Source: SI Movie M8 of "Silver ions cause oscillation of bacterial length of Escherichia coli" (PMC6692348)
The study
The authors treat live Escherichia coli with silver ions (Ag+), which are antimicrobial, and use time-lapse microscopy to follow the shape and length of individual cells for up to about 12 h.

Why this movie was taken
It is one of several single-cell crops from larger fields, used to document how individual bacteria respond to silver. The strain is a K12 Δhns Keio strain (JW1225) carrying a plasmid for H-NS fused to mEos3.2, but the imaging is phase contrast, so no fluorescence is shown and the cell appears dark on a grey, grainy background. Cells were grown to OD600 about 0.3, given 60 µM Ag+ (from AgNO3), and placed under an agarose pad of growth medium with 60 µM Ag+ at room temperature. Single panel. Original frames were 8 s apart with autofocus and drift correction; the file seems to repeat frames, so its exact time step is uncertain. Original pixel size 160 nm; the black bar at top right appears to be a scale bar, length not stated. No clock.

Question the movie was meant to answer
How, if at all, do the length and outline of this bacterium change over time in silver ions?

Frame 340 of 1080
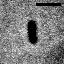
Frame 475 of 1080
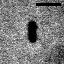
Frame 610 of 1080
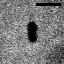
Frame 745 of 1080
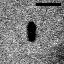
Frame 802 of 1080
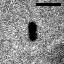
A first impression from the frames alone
Shortening is lopsided: one pole draws in far more than the other, and the second moves only slightly and perhaps later. Seen: from 277 to about 462 the pole farther from the scale bar moves inward while the opposite pole keeps its place. The opposite pole draws in by a much smaller amount, apparently after about 475. Inference: uniform relaxation of the wall should bring both poles in equally unless one end is anchored. One-ended loss could mean that the cytoplasm withdraws from one pole inside the wall, that one pole (perhaps the old one) is mechanically or chemically weaker, or that one end sticks to the glass or agarose. The drift correction could shift apparent movement between poles, but it cannot create the shortening.

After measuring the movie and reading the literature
Silver-treated bacterium shrinks more from one end
About 3.8 hours into silver treatment this one E. coli cell abruptly becomes less dark and starts to shorten, losing about twice as much length at one end as at the other at first, while later shortening is equal at both ends.

First, what was not tested: there are no membrane or wall labels, pole age is unknown, and the no-silver movies were not opened. Mechanism and any special role of silver are therefore inference.

The first reader saw this bacterium shorten mainly at the end farther from the scale bar. That is right; the timing is not. In the crop, length falls from 24.7 to 19.6 px with width nearly unchanged. The crop comes from wide-field movie M1, so I found the same cell there and registered it to nine neighbours. Drift is at most about 0.1 px, while the near pole moves in 0.66 px (0.21 um) and the far pole 1.37 px (0.44 um), at any of three edge thresholds. One non-shrinking cell had a pole difference of 0.54 px, so the target's 0.6-0.7 is real but not huge.

The near pole does not wait: both poles step together at M1 frame 171-174, about 228 min, by 0.29 and 0.56 px. The bias continues briefly (0.24 vs 0.60), then vanishes (0.31 vs 0.32).

The crop's clipped contrast hides that at this step the cell loses darkness and halo, the far half slightly more. This suggests leakage or turgor loss. Shrinkage on membrane permeabilisation is known for LL-37 (PMC5509375), and leakage for antibiotics (PMC8055701). But only four of six shrinking cells fade; the two in M2 do not.

Why one end? Emptying of the cytoplasm inside an intact wall is not supported: the vacated region returns to background grey. Uniform contraction about an off-centre attachment fits the pole movements. It predicts the flank waist moving toward the near pole; instead it moves from 0.8 to about 2.1 px the other way. That favours loss in the far half, but a fixed mark should not move outward either, and a weak internal bright spot is compatible with uniform contraction. I leave these two close, about 45 % and 35 %.

Lopsidedness holds in four of six clearly shrinking cells in two fields; one is symmetric and one near-symmetric. The M9 bias is weaker in its own crop, and three late, small retractions are mixed. Directions differ among cells, against shared drift.

The paper plots this cell's length and marks the drop (Fig. 2A) and reports step-wise shrinkage; I found nothing on poles or fading. Figs 1 and 3-5 were not opened. This is a real, small effect and a new instance of damaged-cell shrinkage.

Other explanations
1. Off-centre adhesion plus uniform contraction (about 35 %). For: the pole movements alone fit a fixed point about 1.65 M1 px to the near side of centre with 21 % strain (inference); the internal bright spot is compatible; out-of-focus debris creeps about 5 px early while cells stay put, so cells are held to one surface. Against: it predicts the flank waist near 0 crop px, and the waist goes the other way. 
2. Cytoplasm retreating inside an intact wall (about 15 %). For: known in damaged E. coli. Against: no dark residual cap, the vacated far pole rises to background (about 178), and shallow and deep thresholds shrink alike. A very low-contrast ghost could escape. 
3. Drift: rejected by neighbours and by differing directions among cells. 
4. Fading or lost halo moving the edge: not the main cause, since half-depth edges give the same ratio; a small part is possible. 
5. Tilt of one end: not excluded, about 5 %. 
6. Old-pole weakness: not testable.

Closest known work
PMC6692348 (opened): same cell, length step plotted; what is left as new is the pole-by-pole difference and the concurrent fading. PMC5509375 (opened; LL-37 on E. coli): shortening coincides with outer- then inner-membrane permeabilisation; septating cells are attacked earlier. Differs: peptide, minutes, dyes, no pole-by-pole measure in the passages read. PMC8055701 (opened; aminoglycosides, fluoroquinolones): membrane damage, solute outflow, cytoplasm retracting and leaving phase-light regions. Differs: no phase-light or residual cap is seen here. PMC8386018 (abstract only): plasmolysis at the cell tip in E. coli envelope mutants. One-pole cytoplasm shrinkage in starvation and localised cecropin entry are recalled from memory; searches did not find them, so novelty is not secure.

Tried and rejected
Drift, tested against nine neighbours and rejected. Edge-threshold artefact, three depths. Ghost cap at the retracting pole, not seen. Delayed onset of the second pole, rejected by step fits. Internal bright spot as landmark: undecided and does not favour local loss. Fading as a companion of every shrinking cell: rejected, absent in the two M2 cells. Merged cells, debris and growing cells in M2 gave meaningless pole values and were discarded. The chain-cell trace has an outlier (-1.55), probably from its neighbour, so that cell is uncertain.

